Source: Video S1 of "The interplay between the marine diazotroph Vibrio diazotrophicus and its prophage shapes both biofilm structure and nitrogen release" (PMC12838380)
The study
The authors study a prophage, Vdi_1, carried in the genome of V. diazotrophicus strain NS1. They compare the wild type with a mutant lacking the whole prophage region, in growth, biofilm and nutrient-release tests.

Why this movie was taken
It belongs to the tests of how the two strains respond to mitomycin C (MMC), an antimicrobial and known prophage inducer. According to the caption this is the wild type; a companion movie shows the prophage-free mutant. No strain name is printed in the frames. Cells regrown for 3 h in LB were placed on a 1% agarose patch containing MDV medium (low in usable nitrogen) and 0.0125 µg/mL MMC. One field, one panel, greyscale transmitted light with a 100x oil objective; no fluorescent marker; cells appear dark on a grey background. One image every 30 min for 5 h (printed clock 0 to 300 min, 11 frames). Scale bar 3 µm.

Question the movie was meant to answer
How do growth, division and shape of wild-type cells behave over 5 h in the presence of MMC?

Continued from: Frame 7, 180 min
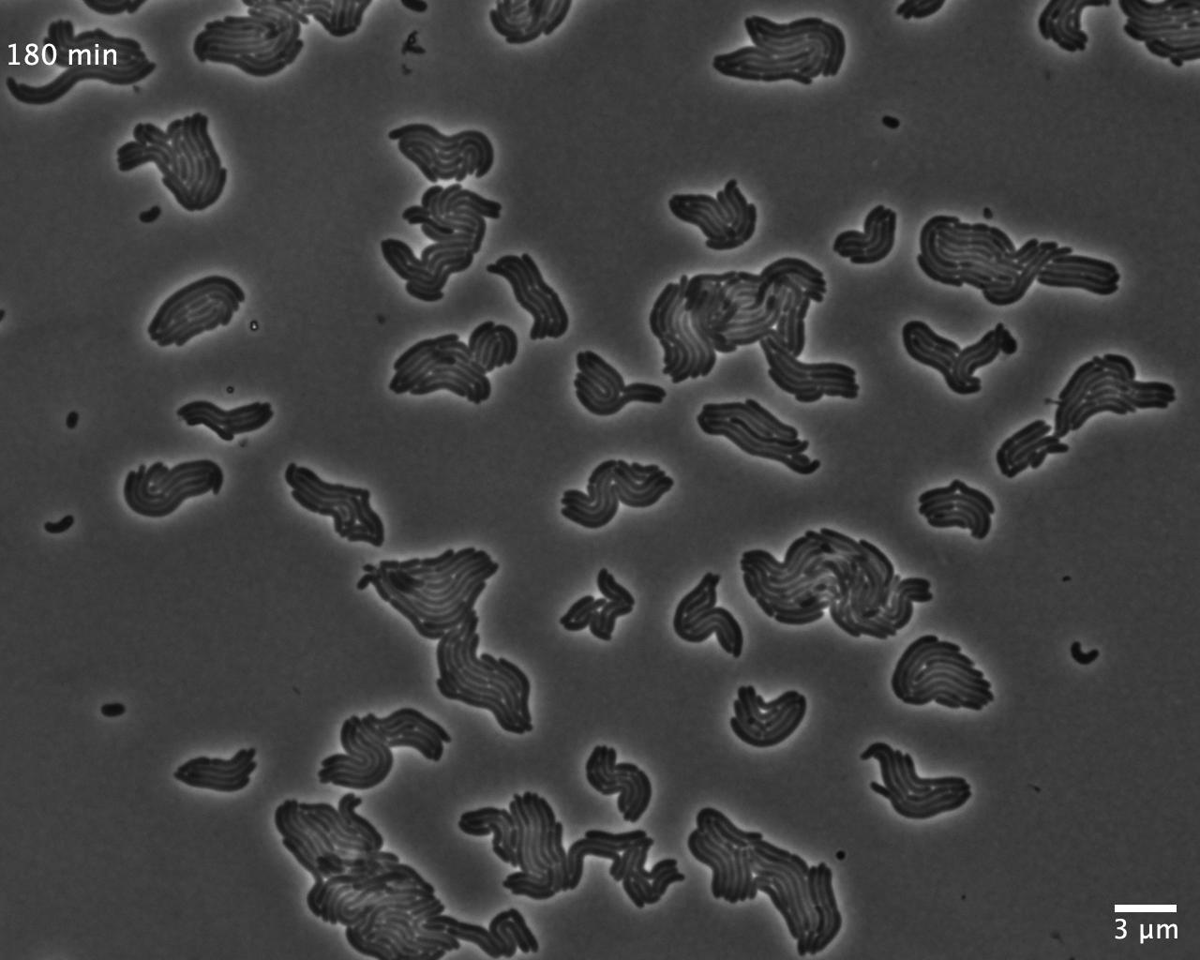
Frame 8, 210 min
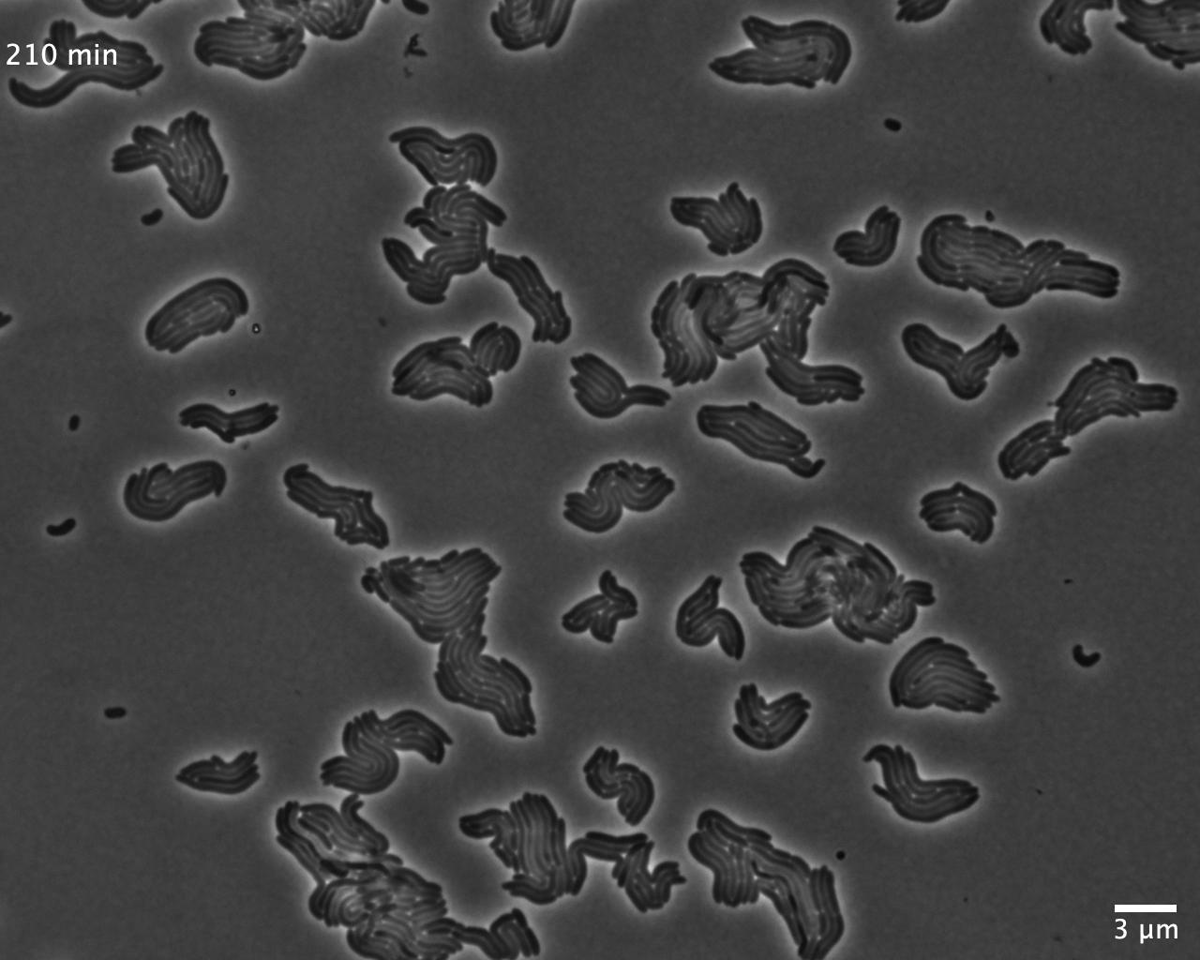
The cells nearly stop growing and the first of them appear to lyse. The typical microcolony gains only about 6% in area. In one of the largest colonies, a tight sheet of rods that was intact 30 min ago now holds a pale, bent channel the width of a rod, running between neighbours that have turned darker and sharper; a similar pale strip has opened inside a long colony beside it. Cells that lose their cytoplasm lose their phase contrast but can keep a rod outline, as lambda-lysed *E. coli* do for a time (PMC10865782), so these are probably ghosts. Cells could also have slid apart, and 30-min sampling would miss a burst.

Long rods persist: the small bent group still shows outlines of about 5 µm without a break. Elsewhere bright points and notched edges mark finished septa, and the edge of the S-shaped bundle carries cells of about 1 µm. Division thus continues in some cells while others remain long, as expected if division is delayed unevenly.

Nutrient limitation and accumulated damage could both slow growth. The prophage-free mutant has also stopped by now, so the arrest does not require Vdi_1. Lysis likewise cannot be assigned to the prophage from contrast alone. In the largest colonies more dark rods cross paler neighbours, supporting local layering. The isolated short cells stay arrested.

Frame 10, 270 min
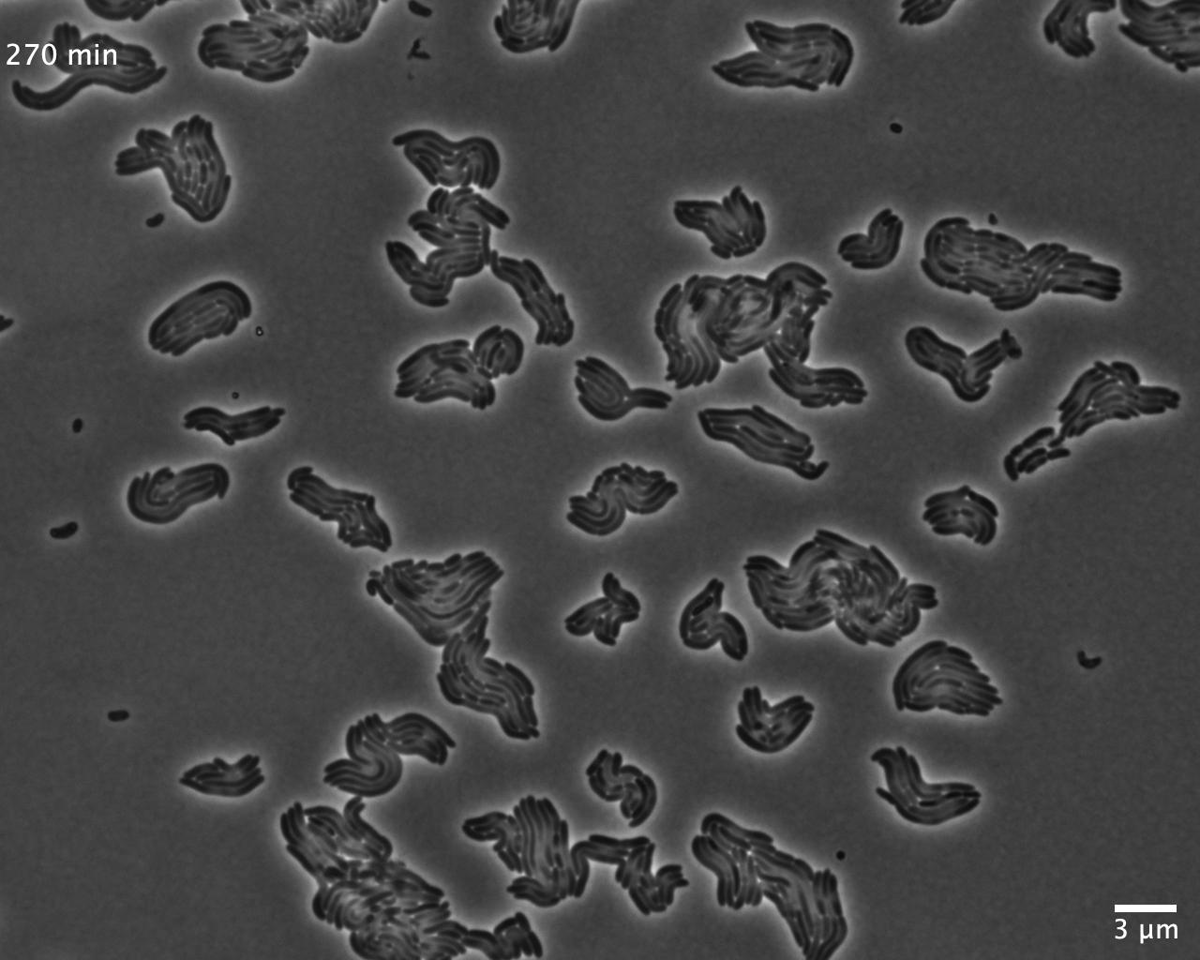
The population has stopped growing, and individual cells inside the microcolonies are now being lost. Over this hour colony outlines stay almost constant while parts of their interiors turn pale. In the small group beside a larger colony, inner rods have disappeared, leaving thin, very dark survivors around empty lanes and about a quarter less cell area. In the bent group the middle rods have faded to a pale patch with short dark pieces and one sharply dark rod, and the fan-shaped colony, previously crossed by continuous rods, now holds short dark segments in a pale field. These look like ghosts, cells that have lost their dense cytoplasm, next to intact neighbours; contraction of dying cytoplasm would also leave short dark pieces. Septa finishing without growth probably add some of the gaps, but they cannot explain whole missing rods.

Lysis in a lysogen under mitomycin C could be prophage induction: *V. natriegens* cultures carrying prophages lyse 3 to 4 h after the drug (PMC6696956). Yet prophage-free mutant colonies also show some pale patches late, so drug toxicity or starvation could produce them too. Most cells at colony edges remain dark and intact, many still long. Some isolated cells that never divided abruptly lose about a quarter of their outline, suggesting that they are dying or losing water.

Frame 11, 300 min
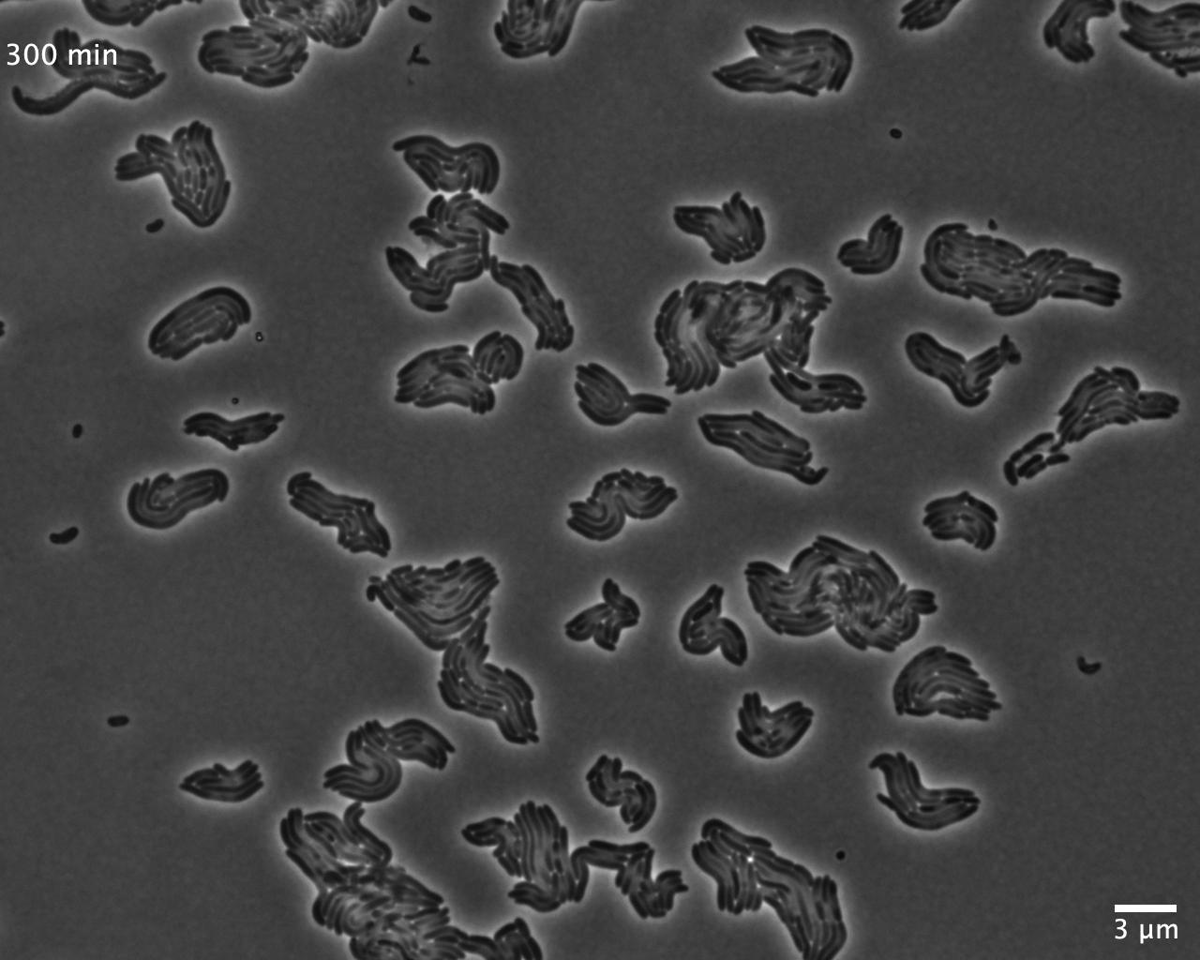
The cells no longer grow: over this half hour nearly every microcolony keeps its outline, its rod arrangement and its bends. Loss of cells inside the colonies continues. In one arc-shaped colony, rods that had paled by 270 min have given way to a bright, crescent-shaped gap, and in the bundle joined to a large colony a pale lane has opened around a sharply dark rod. Both fit cells that lysed or collapsed, followed by neighbours drawing apart, though a burst would fall between frames. The thin, spaced group is unchanged, so loss is local and staggered rather than spreading outward from one site.

Over 5 h these wild-type cells first grew and divided, then lengthened into rods of 4–5 µm as division lagged, then arrested while a minority in many colonies turned pale or vanished. Mass lysis did not occur. The prophage-free mutant under the same drug stayed short, stopped growing earlier, and also developed some pale patches. The greater lengthening therefore goes with carriage of Vdi_1 in this pair of movies, but the late lysis cannot be credited to the prophage from morphology. Separating nutrient exhaustion from mitomycin C damage needs a drug-free control.

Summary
Wild-type *V. diazotrophicus* rods elongate by building wall and divide at mid-cell. DNA crosslinking by mitomycin C is known in other bacteria to trigger SOS, which delays division and can wake prophages. Here most cells kept growing and dividing fast until 60 min, commonly turning single rods into two to four cells. Growth dipped at 90 min, then returned to 50–57% area gain per 30 min until 150 min. From 120 to 180 min elongation outpaced visible division, giving rods of about 4–5 µm in buckled bundles, although faint septa may hide in some. Growth eased by 180 min, fell to about 6% by 210 min and then stopped. From 210 min cells inside colonies turned pale or vanished, probably as lysed ghosts, while most edge cells stayed intact. This fits an uneven division delay after DNA damage, followed by arrest and death of a minority. A few cells never grew. The prophage-free mutant given the same drug stayed short, slowed from 150 min and also developed some late pale patches.

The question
The movie answers this in large part. Wild-type cells grew and divided rapidly (0–60 min), grew equally fast but lengthened with less division (120–150 min), slowed (180–210 min) and had stopped by 240–300 min. They stayed curved rods, becoming long and bent in bundles. Division was delayed, not abolished, since short cells kept appearing at some colony edges. Local loss of cells followed, without mass lysis. The 60, 150, 210 and 300 min frames show this best. Lengths were traced for only a few rods, and division counts inside colonies remain uncertain. Prophage activity itself is invisible. The companion movie suggests that the extra lengthening goes with the prophage, but it is one field per strain; without a drug-free control, arrest cannot be split between drug and starvation.

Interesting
Wild-type rods reached 4–5 µm while mutant rods stayed near 2 µm under the same drug. The difference is clear in these two fields; its cause is a guess. Vdi_1 might supply a division inhibitor, as lambda Kil does (PMC3961180), or change the SOS response. A *sulA* or phage-gene deletion with an FtsZ reporter would test this.

Cells disappeared singly inside colonies from 210 min. Loss is clear, prophage-driven lysis is not, because the mutant also shows pale patches. A phage-capsid reporter with a DNA or membrane-integrity dye and one-minute imaging would separate phage lysis from other death.

Several isolated short cells stayed arrested from the start, and four of five measured lost about a quarter to a third of their outline late, in steps at different times. Dormancy ending in death is a guess; integrity dyes and transfer to drug-free LB would test it.

Growth dipped at 90 min in the wild type but not in the mutant. It rests on one interval and could partly reflect uneven frame timing, so my confidence is moderate. Five-minute imaging with and without drug would settle it.

